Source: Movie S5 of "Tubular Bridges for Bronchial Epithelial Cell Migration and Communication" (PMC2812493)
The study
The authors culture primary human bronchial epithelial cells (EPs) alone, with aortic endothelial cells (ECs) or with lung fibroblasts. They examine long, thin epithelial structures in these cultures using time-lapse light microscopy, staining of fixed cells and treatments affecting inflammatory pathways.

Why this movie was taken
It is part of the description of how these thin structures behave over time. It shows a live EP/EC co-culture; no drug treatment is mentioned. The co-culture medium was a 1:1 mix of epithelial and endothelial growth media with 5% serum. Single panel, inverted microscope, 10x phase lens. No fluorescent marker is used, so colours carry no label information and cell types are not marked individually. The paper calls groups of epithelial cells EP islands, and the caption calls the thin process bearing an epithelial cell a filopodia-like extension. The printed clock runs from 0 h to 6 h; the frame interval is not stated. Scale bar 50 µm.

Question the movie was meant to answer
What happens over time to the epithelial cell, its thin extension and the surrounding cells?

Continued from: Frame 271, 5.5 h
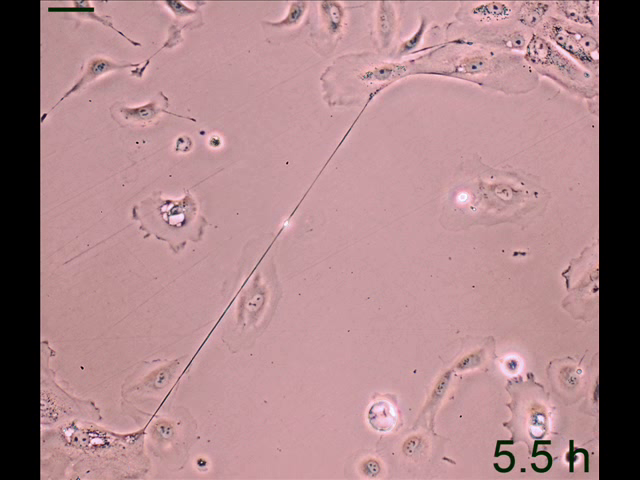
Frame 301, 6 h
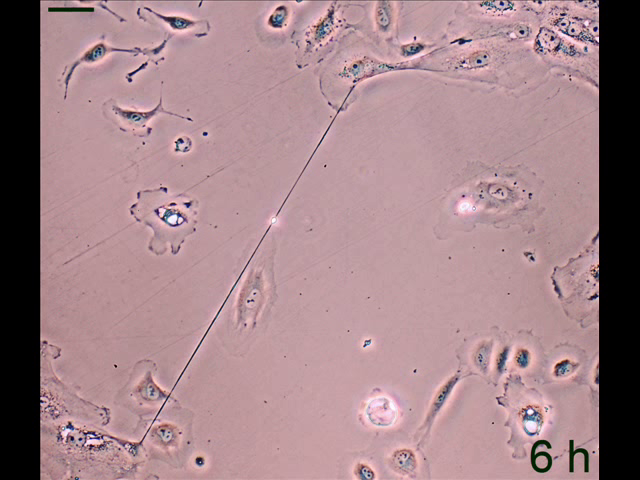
The epithelial cell now crawls sideways to its tether, away from its neighbour, and the tether swings with it, unbroken at 6 h. Its body moves about 30 µm into its own lamella, whose far edge hardly moves, as expected if contraction pulls the body up behind a gripping front. Its neighbour does not follow, so the loose joint movement at 4-5 h has not lasted. The nuclei are now about 135 µm apart, up from about 100, and the cell narrows toward the neighbour, so they probably still adhere under tension.

The tether reaches about 450 µm. Its home base yields by about 13 µm, while its cell end gains only a few micrometres, so this time the home side supplies most of the extra length and the crawling cell little. Lamella now extends around the cell-side insertion, and the rear cone has almost gone.

Elsewhere, two adjoining cells occupy the rounded cell's place, making mitosis much likelier than death, though cleavage was not captured.

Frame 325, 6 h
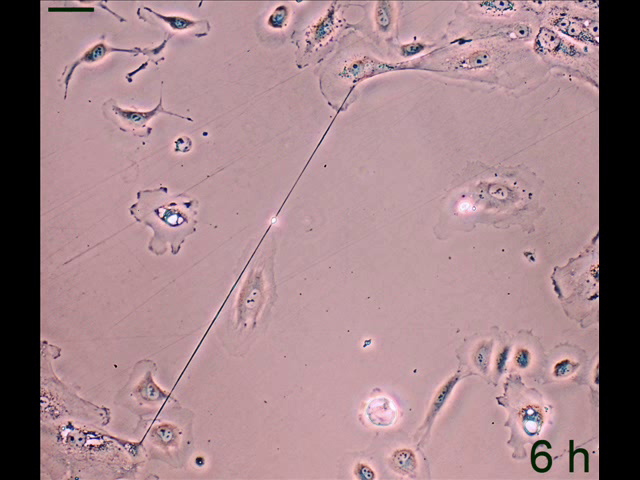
The system shows no visible change: the clock still reads 6 h, and the epithelial cell, the bead on its tether and the pulled-out corner of the home island all keep the same shape and position. The same image is probably being held to the end, so this stillness cannot show that migration has stopped or that the tether has stabilised.

The held view does show that the bead sits where the strand changes calibre. The roughly 280 µm on the home side is thicker and darker than most of the 170 µm toward the cell, so cytoplasm may be collecting at this transition. The two segments remain in line through the bead and past the pale cell's tip, so neither visibly deflects the strand.

Over 6 h, the exposed tether has lengthened from about 115 to 450 µm. About two thirds of this came from movement of the cell end, best explained by the crawling cell drawing it out, and about one third from the home margin and base drawing back. With its far end beside the second island, the strand and its cell now link the two islands. Whether this link would later break or retract remains unseen.

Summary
A migrating epithelial cell can stay joined to its home island by a long, straight process that lengthens as it crawls. At 0 h the slender part spans about 115 µm, with a lamella on the cell's far side. The cell advances fastest in the first half hour, while the home margin draws back along the strand, and by 1 h the process reaches about 230 µm. By 2 h the cell has probably met the second island. It then continues at an uneven pace, closing on a neighbour there until 4 h. At 5 h the two share a smooth, concave edge; the cell then turns, crawls across the line of its tether into open substrate and leaves the neighbour behind, while their connection narrows.

The process reaches about 330 µm at 3 h and 450 µm at 6 h. About two thirds of the gain comes from movement of the cell end and one third from retreat of the home margin and base, which supplies most of it in the last half hour. The process sweeps over other cells without bending, which suggests few attachments along its length. Lamellar traction and actomyosin contraction probably drive the advance, but force was not measured.

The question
The movie answers this clearly for behaviour and partly for mechanism. The epithelial cell crawls away, contacts another island and spreads beside it, so that the cell and its extension come to link the two islands, as an epithelial bridge would. The extension lengthens nearly fourfold without breaking or retracting by 6 h (frames at 0, 1, 3, 4 and 6 h). The home island yields at the attachment, while the second island's cells shift and rearrange. Nearby, similar strands retract or disappear. One cell rounds up, becomes a round pair at 2.5 h and spreads as two cells by 3 h; two more divisions are likely later.

The leading lamella and shrinking rear cone favour the cell drawing out the process, but filament growth is not excluded. Both routes, protrusion and cells moving apart, are described for other thin intercellular bridges (PMC13237313). Cell types, junctions and the process's origin before 0 h remain unresolved.

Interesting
1. Bulges travel along the process and reduce from three at 3 h to two at 4 h and one by 5.5 h, and between 4 and 5 h one falls back while the other advances. They could be mobile cytoplasm in a thin tube, or membrane instabilities under tension. I am moderately confident that they move, less so that they merge. Cytoplasmic, membrane and microtubule markers with rapid imaging would test this.

2. The cell and its neighbour share a concave edge at 5 h that persists as their nuclei separate from about 80 to 135 µm by 6 h. A common actin cable held by junctions could transmit load; I am moderately unsure. Actin and E-cadherin imaging, laser cutting of the edge, or blocking cadherin would test it.

3. The tether persists while a strand at the second island parts by 3 h. Its yielding base and supply of material from the cell may limit tension. This is speculative, based on few strands. Traction-force imaging, laser cutting to measure recoil, and myosin inhibition could test whether slippage protects it.

